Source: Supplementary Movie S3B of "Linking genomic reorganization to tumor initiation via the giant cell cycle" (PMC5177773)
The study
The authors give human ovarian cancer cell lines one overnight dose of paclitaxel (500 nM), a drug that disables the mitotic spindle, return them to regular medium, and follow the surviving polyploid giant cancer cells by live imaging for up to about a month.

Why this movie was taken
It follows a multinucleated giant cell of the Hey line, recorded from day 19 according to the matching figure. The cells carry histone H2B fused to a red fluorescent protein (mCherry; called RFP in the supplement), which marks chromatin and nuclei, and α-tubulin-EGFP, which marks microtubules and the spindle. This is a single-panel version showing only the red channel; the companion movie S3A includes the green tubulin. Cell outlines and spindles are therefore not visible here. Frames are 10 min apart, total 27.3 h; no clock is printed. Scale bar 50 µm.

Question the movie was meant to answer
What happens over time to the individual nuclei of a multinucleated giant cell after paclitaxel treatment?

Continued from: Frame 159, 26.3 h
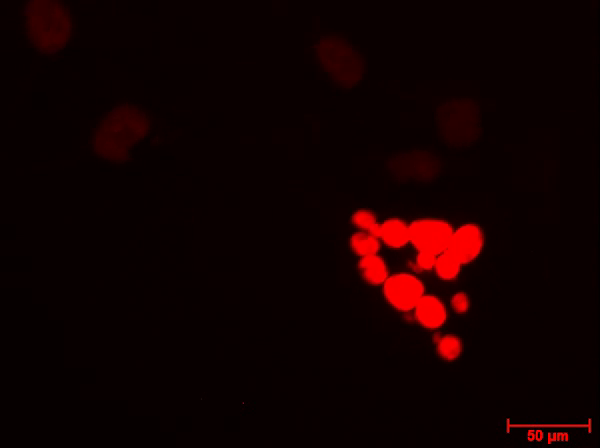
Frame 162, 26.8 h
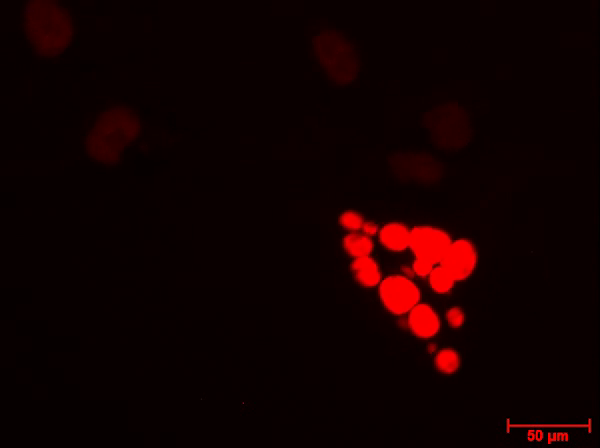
The giant cell keeps lengthening in interphase, now from both ends. Between the nuclei at opposite tips, the distance grows from about 93 to 104 µm while the cluster's width stays near 62 µm. At the base, a small nucleus draws steadily outward from the round one beside it, from about 20 to 28 µm. At the other tip, the terminal nucleus moves from about 25 to 28 µm from the bright pair, mainly in the last ten minutes, and itself travels outward. Active spreading of the cell edges, probably by actomyosin and adhesions, therefore fits better than the simple lag I proposed at 26.3 h.

This stretching separates small chromatin bodies from larger neighbours: the tiny body near the terminal nucleus now has a clear gap, strengthening its identity as a micronucleus. The bright pair remains distinct, about 21 µm apart.

Two of the lobed daughter's progeny approach from about 38 to 32 µm, which still cannot distinguish one shared cytoplasm from neighbouring cells.

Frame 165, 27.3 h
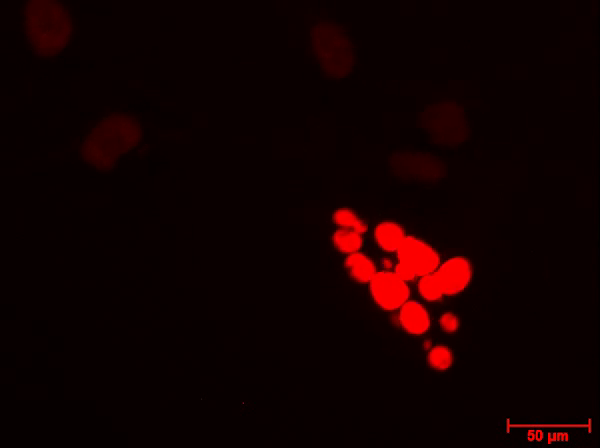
The giant cell stops lengthening and shifts its contents sideways past one another. Its tip-to-tip length holds near 103 µm, but the large nuclei on one flank slide roughly 9-12 µm toward the terminal nucleus relative to the bright pair, mostly after 27.0 h, while the opposite row largely keeps its spacing. Local cytoplasmic flow or motor-driven transport is probably moving them; rearranging neighbours in a tight clump could look similar.

The sliding separates two large nuclei whose outlines had merged, from about 21 to 25 µm, so they overlapped without fusing. A tiny body in the central gap also comes clear, while another now touches its neighbour; contact alone does not show fusion. The bright pair stays about 22 µm apart.

The movie ends with the clustered nuclei still separate and none having entered mitosis. One dividing nucleus at the cluster's edge founded a lineage that divided again, so fates differed, although whether that nucleus ever shared the giant cell's cytoplasm remains unproven.

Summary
The giant cell, a paclitaxel survivor, packages its genome in about a dozen separate nuclei. None visibly entered mitosis in 27.3 h while probable cytoskeletal forces stretched, gathered and rotated them (15.7-16.4 h), then slid them past one another (27.3 h). They touched and overlapped, but no fusion was shown. The companion recording with tubulin shows the cluster inside one tubulin-filled cell with a bright central microtubule focus. One small nucleus collapsed at 17.1-17.4 h, as tubulin flooded into it, so its envelope probably ruptured.

A nucleus at the cluster's edge behaved differently. Its chromatin formed a plate by 2.8 h and split, probably two ways, by 3.4 h into equal products, a round and a lobed nucleus; the resident edge nucleus stayed behind. The daughters moved off independently. About 18 h later both divided again. The lobed one aligned at 20.9 h and split three ways by 21.8 h into unequal nuclei; the round one held a plate from 21.8 to 23.3 h and split into two equal ones. These five outlying nuclei persisted to the end. The system thus combined a persistent multinucleated cell with a cycling, error-prone lineage. Spindle polarity is inferred from chromatin geometry.

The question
The movie answers this partly. Nuclear fates differed: one nucleus entered mitosis and founded a lineage that divided again (2.8-4.4 h and 20.9-23.8 h), while the clustered nuclei remained unfused and undivided (0.0, 11.4, 17.1 and 27.3 h). One small nucleus collapsed, but no cell death was evident.

The movie cannot prove that the dividing nucleus came from the giant cell. The authors describe two nuclei budding from it. However, the mother is not resolved before mitosis, and the daughters carried far less tubulin-EGFP than the giant cell as soon as they emerged, so a neighbouring or already separated cell would look the same. Nor does it settle whether small bodies bud or merely overlap. It shows one cluster for just over a day, so it gives no frequencies or long-term fates.

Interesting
1. The giant cell's nuclei roughly doubled their total H2B-mCherry between 6.4 and 18.1 h, and tubulin-EGFP in its cytoplasm rose several-fold in the companion recording. The two daughters' totals barely changed, although they went through a cycle and divided, so the exposure did not change and H2B-mCherry here does not track DNA content. Increased transgene expression in one cytoplasm is the simplest reading. Endoreplication is possible too, since the larger bright nucleus widened from about 19 to 24 µm, but flattening could do that. I am confident of the rise, not of replication; EdU pulses, a PCNA reporter and calibrated three-dimensional DNA measurements would test it.

2. Two sister nuclei that began with equal H2B-mCherry divided within about an hour or two of each other, one three ways (about 42, 33 and 26%) and one two ways (equally). Unequal centrosome number, or success in clustering extra centrosomes, could explain it. I am fairly sure of the geometry and the unequal split, less of the cause; centrin imaging and single-cell sequencing of the progeny would test it.

3. The lobed nucleus's cleft closed and reopened for hours, then nearly vanished just before mitosis. Cytoskeletal force, perhaps around a centrosome, may hold the fold. Confidence is moderate for the shape change, though tilt could contribute; lamin and centrosome imaging with dynein or myosin inhibition would test it.

4. Single nuclei can lose their envelope barrier while others in the same cytoplasm keep it. The compacted nucleus did so within about ten minutes, and a pale neighbour filled with tubulin over the next hour or so without compacting. Confidence is fairly high for the first and moderate for the second; an NLS reporter and cGAS imaging would test it.

